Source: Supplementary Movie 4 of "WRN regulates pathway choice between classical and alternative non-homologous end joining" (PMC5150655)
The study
The authors ask what WRN, a RecQ family helicase and exonuclease, does in the different end-joining pathways that repair DNA double-strand breaks. In live cells they make breaks along a short track with a 435 nm laser and film fluorescently tagged repair proteins on a spinning disk confocal microscope.

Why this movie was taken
It shows CtIP, a DNA end-resection factor, in AG11395 patient fibroblasts, which lack WRN; a companion movie shows the same cells expressing mCherry-WRN. Three panels show the same field: mCherry (orange; labelled mCherry only, apparently the control without WRN), GFP-CtIP (green) and the merge. White arrows are drawn on the GFP-CtIP and merge panels; the paper does not explain them, but they probably mark the irradiated site. The printed clock runs from about -7.5 s to 5 min 2.7 s, with zero probably the laser exposure; images were taken every 10-20 s. Scale bar 4.30 µm.

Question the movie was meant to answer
In cells without WRN, does the distribution of GFP-CtIP change after laser damage, and if so, where and when?

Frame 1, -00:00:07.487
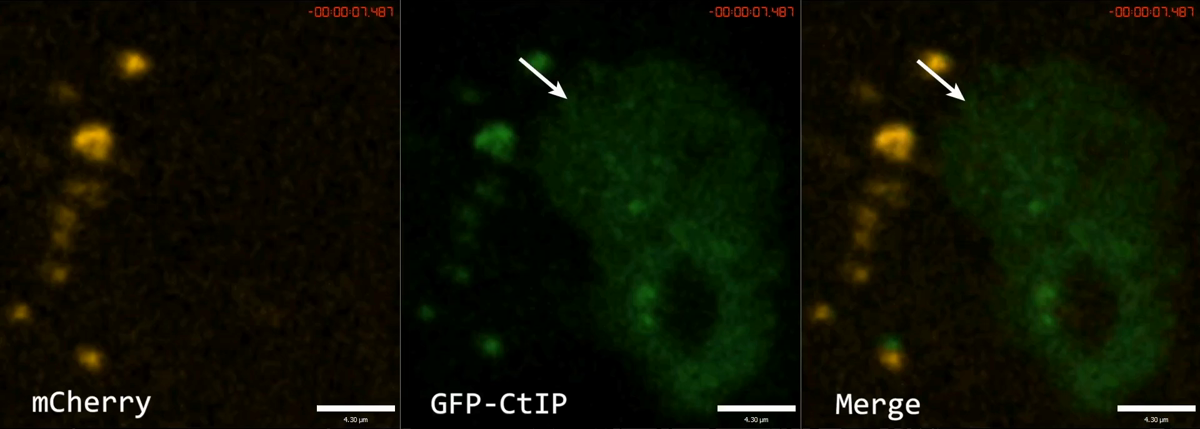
The large GFP-CtIP-filled body is the nucleus of a Werner patient fibroblast, which has no WRN to act on broken DNA. When both strands break, Ku can bind the ends and channel them into classical end joining, which largely protects them. Alternatively, CtIP can work with the MRE11 complex to start cutting back one strand. The exposed single-stranded DNA then feeds homologous recombination or, through short matching sequences, error-prone alternative end joining. The experiment asks whether CtIP gathers at laser-made breaks when WRN is absent to influence that choice.

Seven seconds before the presumed laser exposure, CtIP is in its resting state: spread through the nucleoplasm, with no track of enrichment at the arrowed edge. It is scarce in a rounded region at the far end, probably a nucleolus. Small brighter spots beside that region, and one equally bright spot between it and the arrowed edge, predate the damage; they may be spontaneous repair sites or local accumulations of overexpressed protein. The mCherry control shows little nuclear signal. The bright bodies outside the nucleus appear in both channels, so they are probably autofluorescent or protein-laden lysosomes rather than CtIP structures, and they should not be read as repair foci.

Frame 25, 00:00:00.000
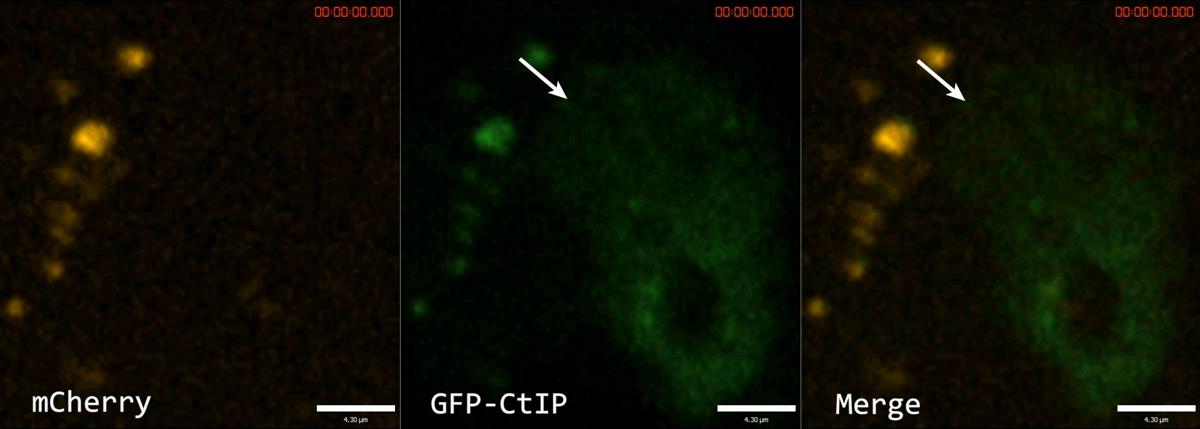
GFP-CtIP has not gathered at the arrowed site at the presumed moment of laser exposure. Instead, the nucleus has lost signal, most strongly in the half nearest the arrow, while CtIP around the probable nucleolus at the far end keeps more of its brightness. This gradient most likely reflects bleaching of GFP by the 435 nm laser: tagged molecules passing through the track go dark, and because unbound CtIP diffuses through the nucleoplasm, the loss spreads beyond the track itself. The dimming should therefore not be read as CtIP being expelled or degraded.

A small focus shift may contribute, since one of the bodies outside the nucleus has vanished from both channels while the largest stays bright. The small nuclear spots have also faded, without any new ones forming. If breaks now exist, CtIP has not yet visibly bound them. In other human cells, its recruitment to laser damage usually takes from tens of seconds to minutes, so an absence here says nothing yet about WRN.

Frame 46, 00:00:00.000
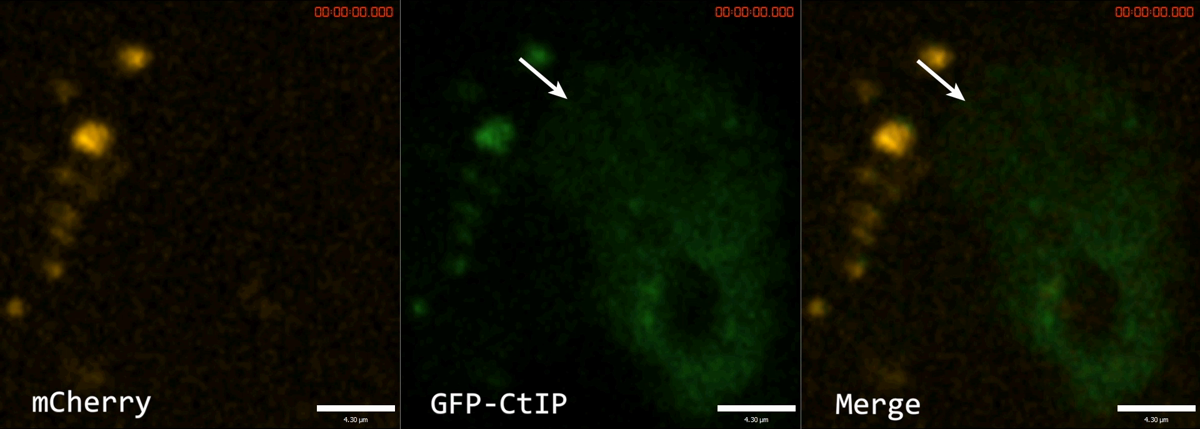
GFP-CtIP shows no new behaviour here, because the clock still reads zero and the movie is holding the same time point: even the fine grain of the nucleoplasmic signal repeats. CtIP is still diffuse, dimmer in the half of the nucleus near the arrow and brighter around the probable nucleolus, with no track or new focus at the arrowed site.

No biological time has passed, so this stillness cannot count as a failure of CtIP to bind breaks in cells without WRN. Nor can it show whether the dim half will refill as unbleached CtIP diffuses in from the rest of the nucleus, which would be expected within seconds to tens of seconds if most of the protein is mobile and bleaching caused the loss. The later time points have to test both recruitment and refilling.

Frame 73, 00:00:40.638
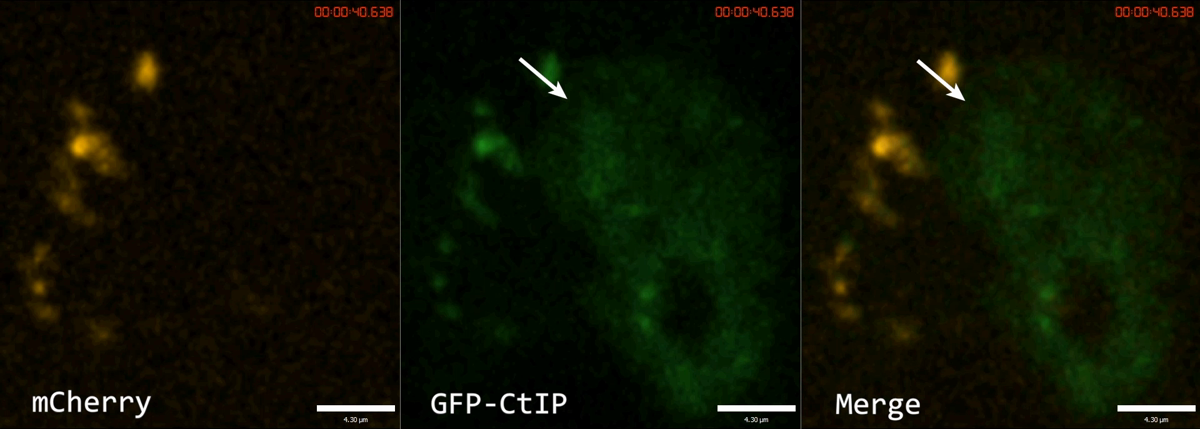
CtIP has begun to gather on the damaged chromatin even though this cell has no WRN. By about 21 s GFP-CtIP is modestly enriched in a diffuse patch just inside the arrowed edge, and by about 41 s the patch is a clearer short band, roughly 5 µm long. Over the first 21 s the dimmed half of the nucleus as a whole also regains about half of the signal it lost, while the far half hardly changes, as expected if unbleached CtIP diffuses in. That refilling then stops, short of the starting level, between 21 and 41 s, whereas the band keeps brightening. Refilling alone should only level the signal, so a band brighter than the neighbouring nucleoplasm points to retention, probably by MRE11-complex proteins or by DNA at the breaks.

The mCherry control shows no matching band, so bleed-through or a general rise in fluorescence is unlikely. The small spots beside the probable nucleolus persist, consistent with structures that predate the damage. The bodies outside the nucleus shift and change shape together in both channels, as moving lysosomes would.

The band is still faint. It shows that CtIP can accumulate without WRN, but not that resection has started.

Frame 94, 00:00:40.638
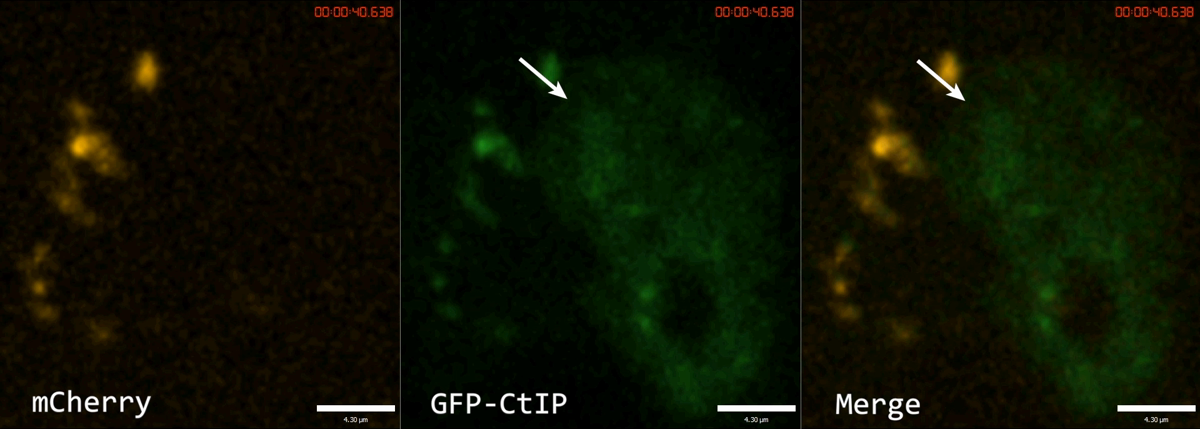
GFP-CtIP has not moved on from the last note: the clock still reads 40.6 s and the movie is holding the same time point, so no biological time has passed. The faint band inside the arrowed edge, the diffuse nucleoplasmic pool and the spots beside the probable nucleolus all keep their positions and relative brightness, and the mCherry control still has no matching band.

The band's constancy therefore cannot be read as a plateau in recruitment or as stable binding of CtIP to damaged chromatin. Those readings need later time points: continued brightening would mean that CtIP is still arriving faster than it leaves, whereas fading back into the nucleoplasm would suggest that retention without WRN is brief.

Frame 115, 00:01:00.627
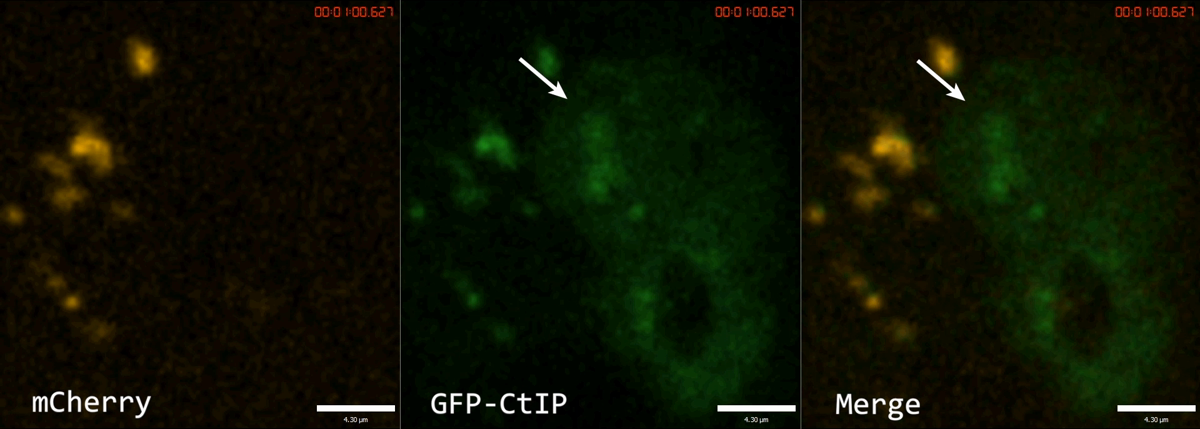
CtIP is still arriving at the damaged chromatin faster than it leaves: between about 41 and 61 s the GFP-CtIP band inside the arrowed edge brightens and sharpens, while the nucleoplasm beside it does not brighten with it. That growing contrast favours retention over simple refilling of bleached nucleoplasm. The band stays about 5 µm long and does not spread visibly, so CtIP is concentrating on chromatin already marked, with denser patches that may reflect clustered breaks or uneven chromatin.

Mobile CtIP from the rest of the nucleus probably supplies the band, binding through the MRE11 complex, although WRN's absence evidently does not block this step. The mCherry control still shows no band. A small spot just beyond the band's inner end stands out again, but it is the one that was already bright before the laser exposure and was bleached by it, so it is a pre-existing structure regaining CtIP rather than a new damage site. The spots beside the probable nucleolus have blurred together, probably by slight focus or nuclear movement. Accumulation alone still does not show that resection has begun.

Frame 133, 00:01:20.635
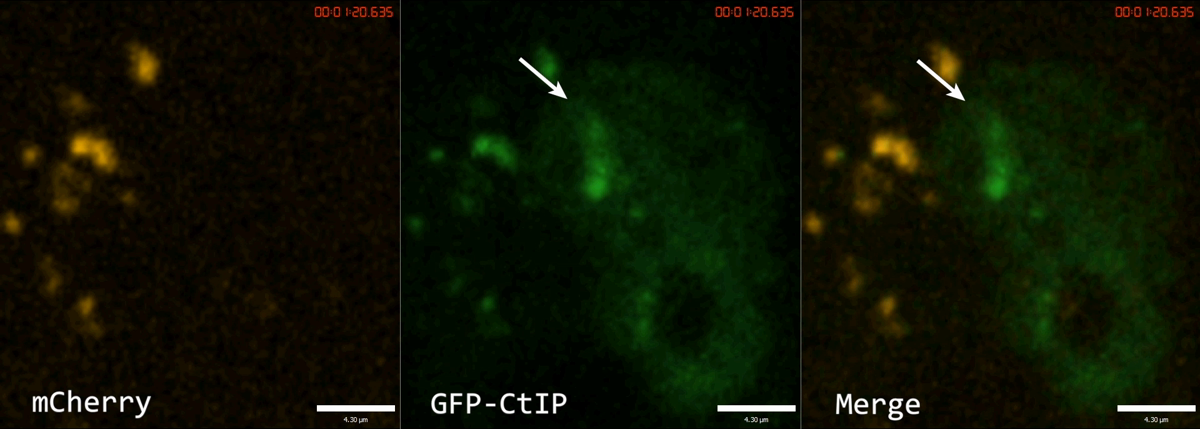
CtIP keeps accumulating on the damaged chromatin without WRN. Between about 61 and 81 s its band becomes distinctly brighter and narrower, while the surrounding nucleoplasm stays dim, so net binding has not yet levelled off. The gain is uneven: the end deeper in the nucleus is now clearly the brightest, and the end nearest the arrow stays fainter. Breaks may be denser there, or the chromatin more compact, offering more binding sites per volume. The MRE11 complex may also matter: CtIP recruitment in mammalian cells depends on its NBS1 subunit and on ATM, although CtIP lacking its ATM phosphorylation sites still loads normally at first (PMC3585124). Nothing here reports those steps.

Some of the sharpening may come from a small focus change, although the brightening is confined to the band and the mCherry control still lacks one. The older spot just beyond the inner end does not brighten while the band does, so it is not behaving as a recruitment site. Whether the retained CtIP is promoting resection remains unseen.

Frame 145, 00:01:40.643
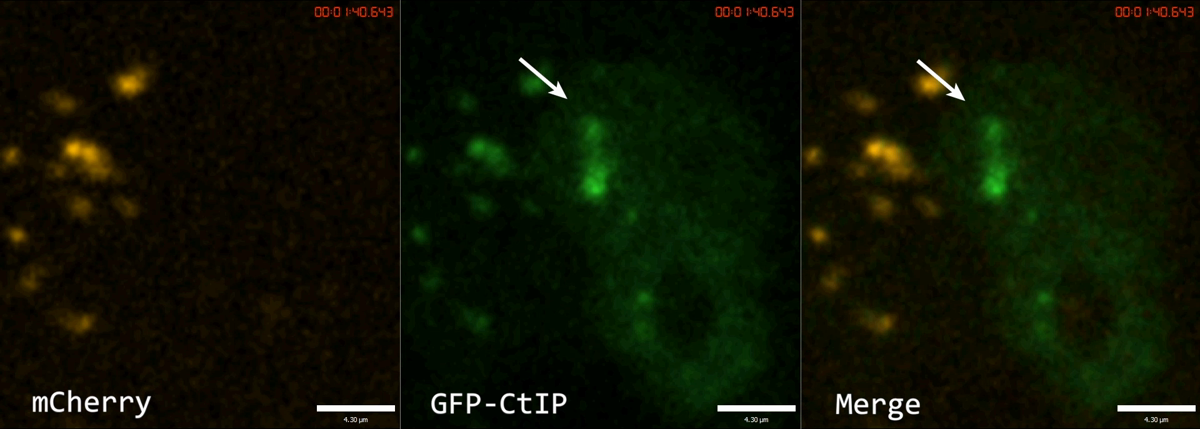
CtIP is still concentrating on the damaged chromatin at 101 s without WRN, and it does so along the whole track. The GFP-CtIP band gains roughly a third over its background since 81 s: the outer part, nearest the arrow, strengthens until its clump is distinct, and the inner end, already the brightest, gains at a similar relative rate. The unevenness was there when the band first became clear, so it more likely reflects where breaks or binding partners are densest than a front of CtIP moving along the track, though uneven chromatin could also make these clumps.

The surrounding nucleoplasm looks slightly dimmer, so part of the band's contrast comes from a falling background. CtIP moving from the mobile pool onto breaks could contribute, but so could bleaching from repeated imaging or a small focus change; the latter may also explain why one spot beside the probable nucleolus looks crisper. The mCherry control still has no band, and its cytoplasmic bodies, probably lysosomes, merely shift and change shape. CtIP shows no sign of release or of spreading beyond the track.

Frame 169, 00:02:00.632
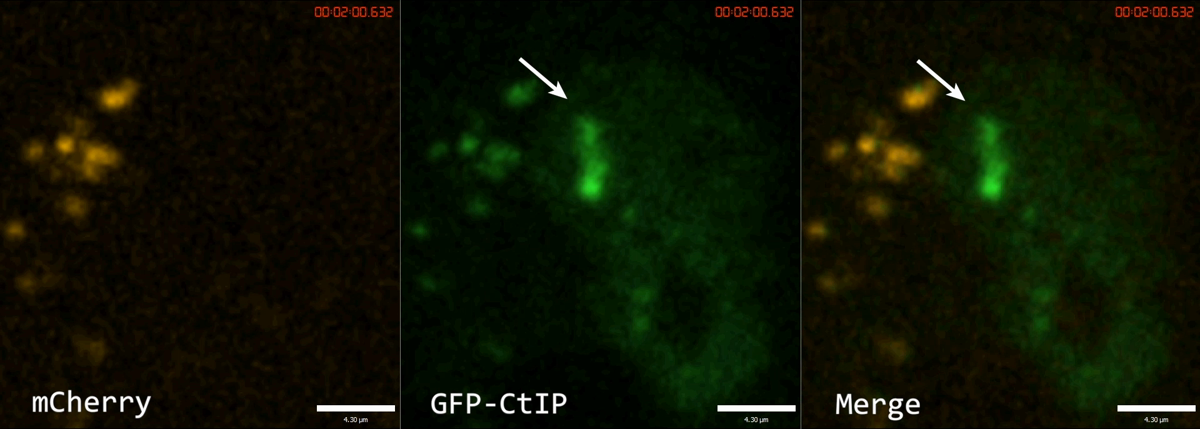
CtIP is still building up on the damaged chromatin two minutes after the presumed exposure, and it now fills the track more continuously. The GFP-CtIP band gains nearly another third since 101 s, and the gap between its outer clump and its inner end has partly closed, leaving a nearly unbroken line with the inner end still strongest. The fill-in suggests that sparser stretches are loading too, although a small focus change could also smooth the clumps. The inner end is just reaching the display ceiling, so from here its apparent brightness can understate its gain. The band has neither lengthened nor widened, so CtIP remains confined to the originally damaged chromatin.

The nucleoplasm is little changed, so the band's gain is not just a falling background. The crisp spot beside the probable nucleolus has softened again, unlike the band, so it shows no comparable recruitment. The mCherry control lacks a band, while the cytoplasmic cluster separates into smaller bodies in both channels, as moving lysosomes would. Without WRN, net CtIP retention therefore persists for at least two minutes.

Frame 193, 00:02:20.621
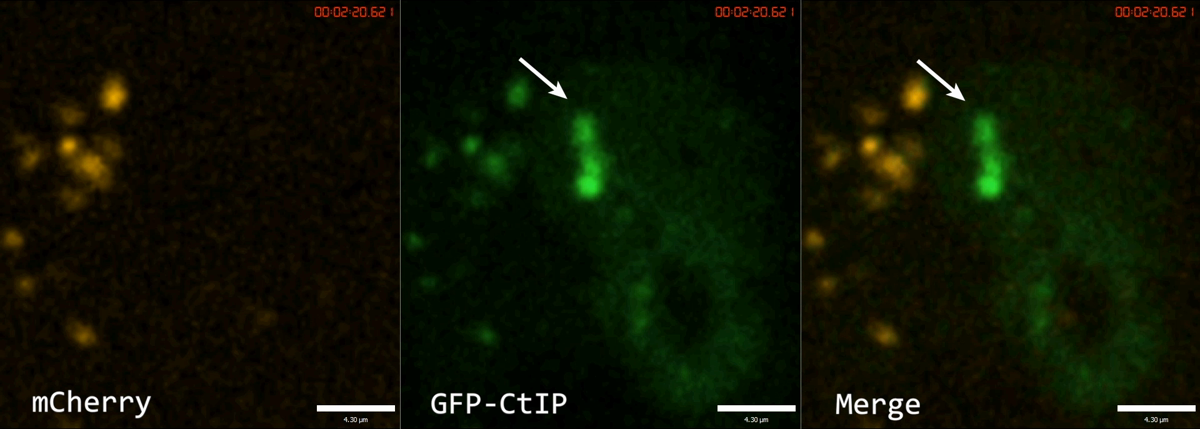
CtIP is still being retained on the damaged chromatin at 141 s without WRN. The GFP-CtIP band gains about a quarter in total, spread along its length, with the fainter outer half strengthening and the bright patch at the inner end enlarging, so no part of the track shows that its binding sites are full. The band again looks beaded, with about three clumps in a row, so the smoother line at two minutes was probably partly a focus effect. Clumps that recur in roughly the same places fit a fixed pattern of breaks or chromatin density rather than CtIP wandering along the track.

The nucleoplasm around the band dims further, while CtIP around the probable nucleolus keeps more signal. Capture from the mobile pool, imaging bleaching or a slight focus change could each contribute. The small spots beside the nucleolus stay weak, so recruitment remains specific to the track, and the mCherry control still has no band.

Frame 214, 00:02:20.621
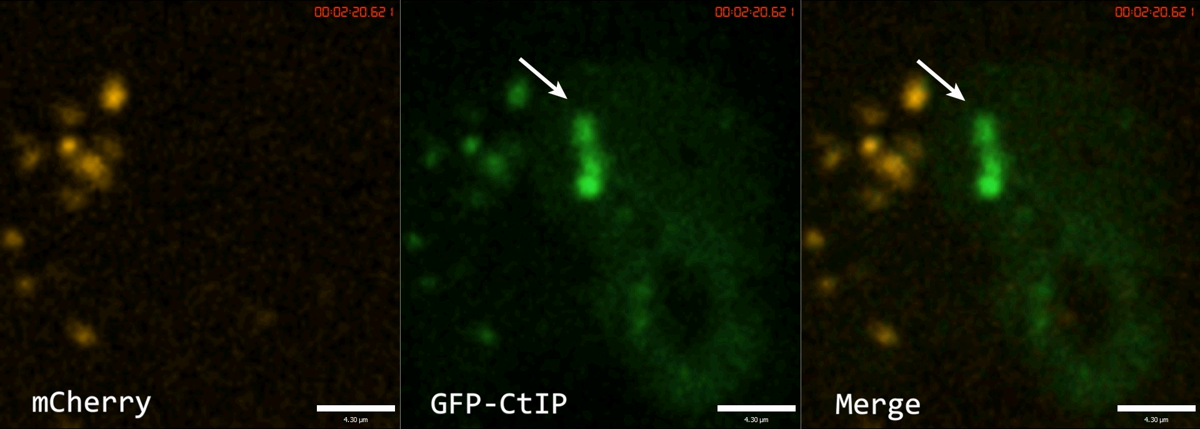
GFP-CtIP shows no new behaviour here, because the clock still reads 140.6 s and the movie is holding the same time point. The beaded band on the damaged chromatin, its brightest patch at the inner end, the dim nucleoplasm and the signal around the probable nucleolus are all unchanged, and the mCherry control still has no band.

This stillness therefore cannot show that CtIP binding has reached a plateau, nor that the clumps are fixed in place; the evidence for a stable clump pattern remains their recurrence between separate time points. At the last real step CtIP was still gaining on the track without WRN. The next time points have to show whether arrival keeps outpacing release or the two come into balance.

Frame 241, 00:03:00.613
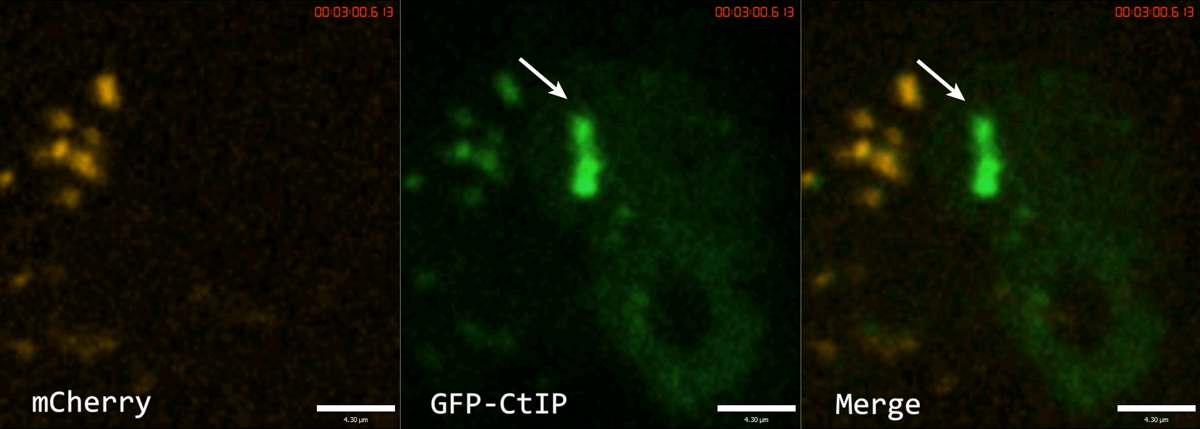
CtIP retention on the damaged chromatin keeps growing without WRN, three minutes after the presumed exposure. Between 141 and 181 s the GFP-CtIP band gains about a quarter overall and brightens along its length. The patch next to the inner end now also reaches the display ceiling, so the two look nearly merged into one bright block, but the unclipped part of the signal shows the inner end still the stronger and still gaining; the outer clump also strengthens but stays weaker. Arrival has therefore not come into balance with release. The block looks slightly broader, but brighter signal alone can do that, and the band has not lengthened.

The diffuse CtIP between the track and the probable nucleolus dims slightly and the spots beside the nucleolus fade, while the far rim hardly changes. Some drain of mobile CtIP into the track, imaging bleaching or focus could each contribute. If imaging bleaching does, it makes the band's growth look smaller than it is. The mCherry control still has no band.

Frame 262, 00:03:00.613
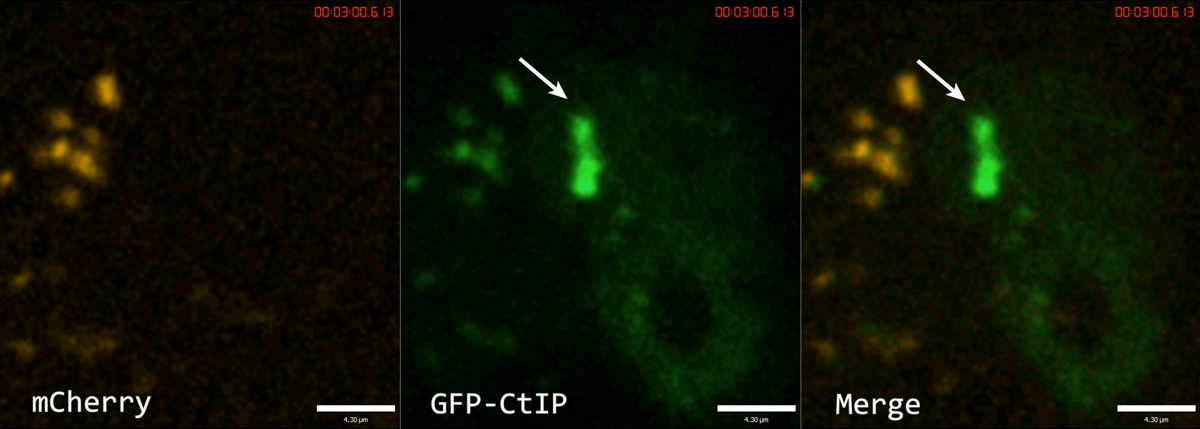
GFP-CtIP has done nothing new here, because the clock still reads 180.6 s and the movie is holding the same time point. The band on the damaged chromatin, with its bright inner block and weaker outer clump, is unchanged, as are the dim nucleoplasm and the remaining signal around the probable nucleolus. The mCherry control still has no band; its faint flicker across the nucleus is no more than noise.

The pause therefore says nothing about whether CtIP binding is levelling off without WRN. At the last real step the band was still gaining. Because the inner block is clipped by the display, later time points have to be judged from the unclipped signal and the fainter outer half: a steady level there while the nucleoplasm fades could be near balance, or could be gaining CtIP that imaging bleaching hides, whereas a fall faster than the nucleoplasm would point to net release.

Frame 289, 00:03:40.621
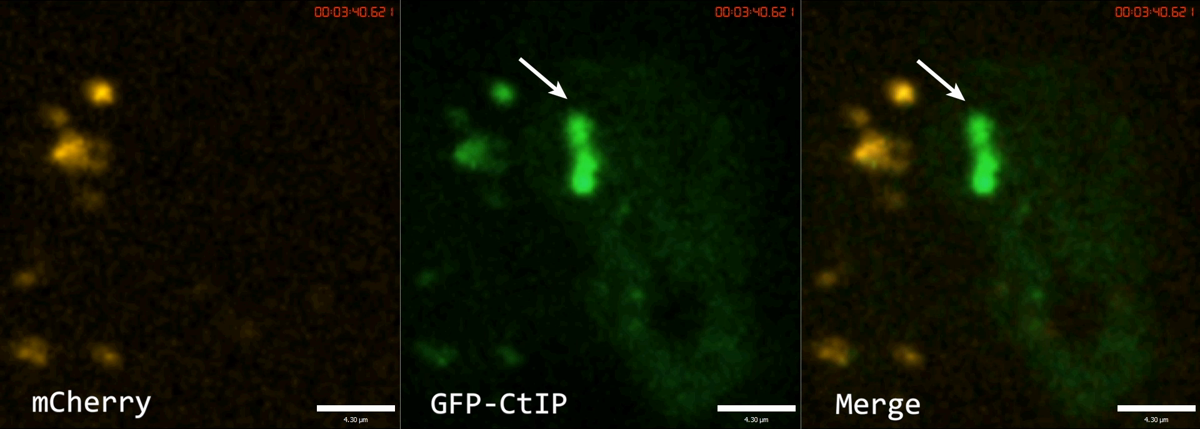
CtIP is still loading onto the damaged chromatin without WRN at 221 s, more slowly than in the first two minutes. The inner block looks about as bright as at 181 s only because the display is clipped there: the unclipped part of its signal rises clearly, the outer clump strengthens as well, and the whole band gains at least a tenth. Over the same 40 s the nucleoplasm, including the rim around the probable nucleolus, fades a little. A band that gains while the pool dims argues that arrival still exceeds release; imaging bleaching, if it contributes, would make the true gain larger.

A waist between the outer clump and the inner block is present at both 201 and 221 s. That recurrence supports a fixed pattern of breaks or chromatin density. The band is slightly displaced and bent but has not spread; the probable nucleolus shifts in much the same direction, so the nucleus itself probably moved. The mCherry control still has no band.

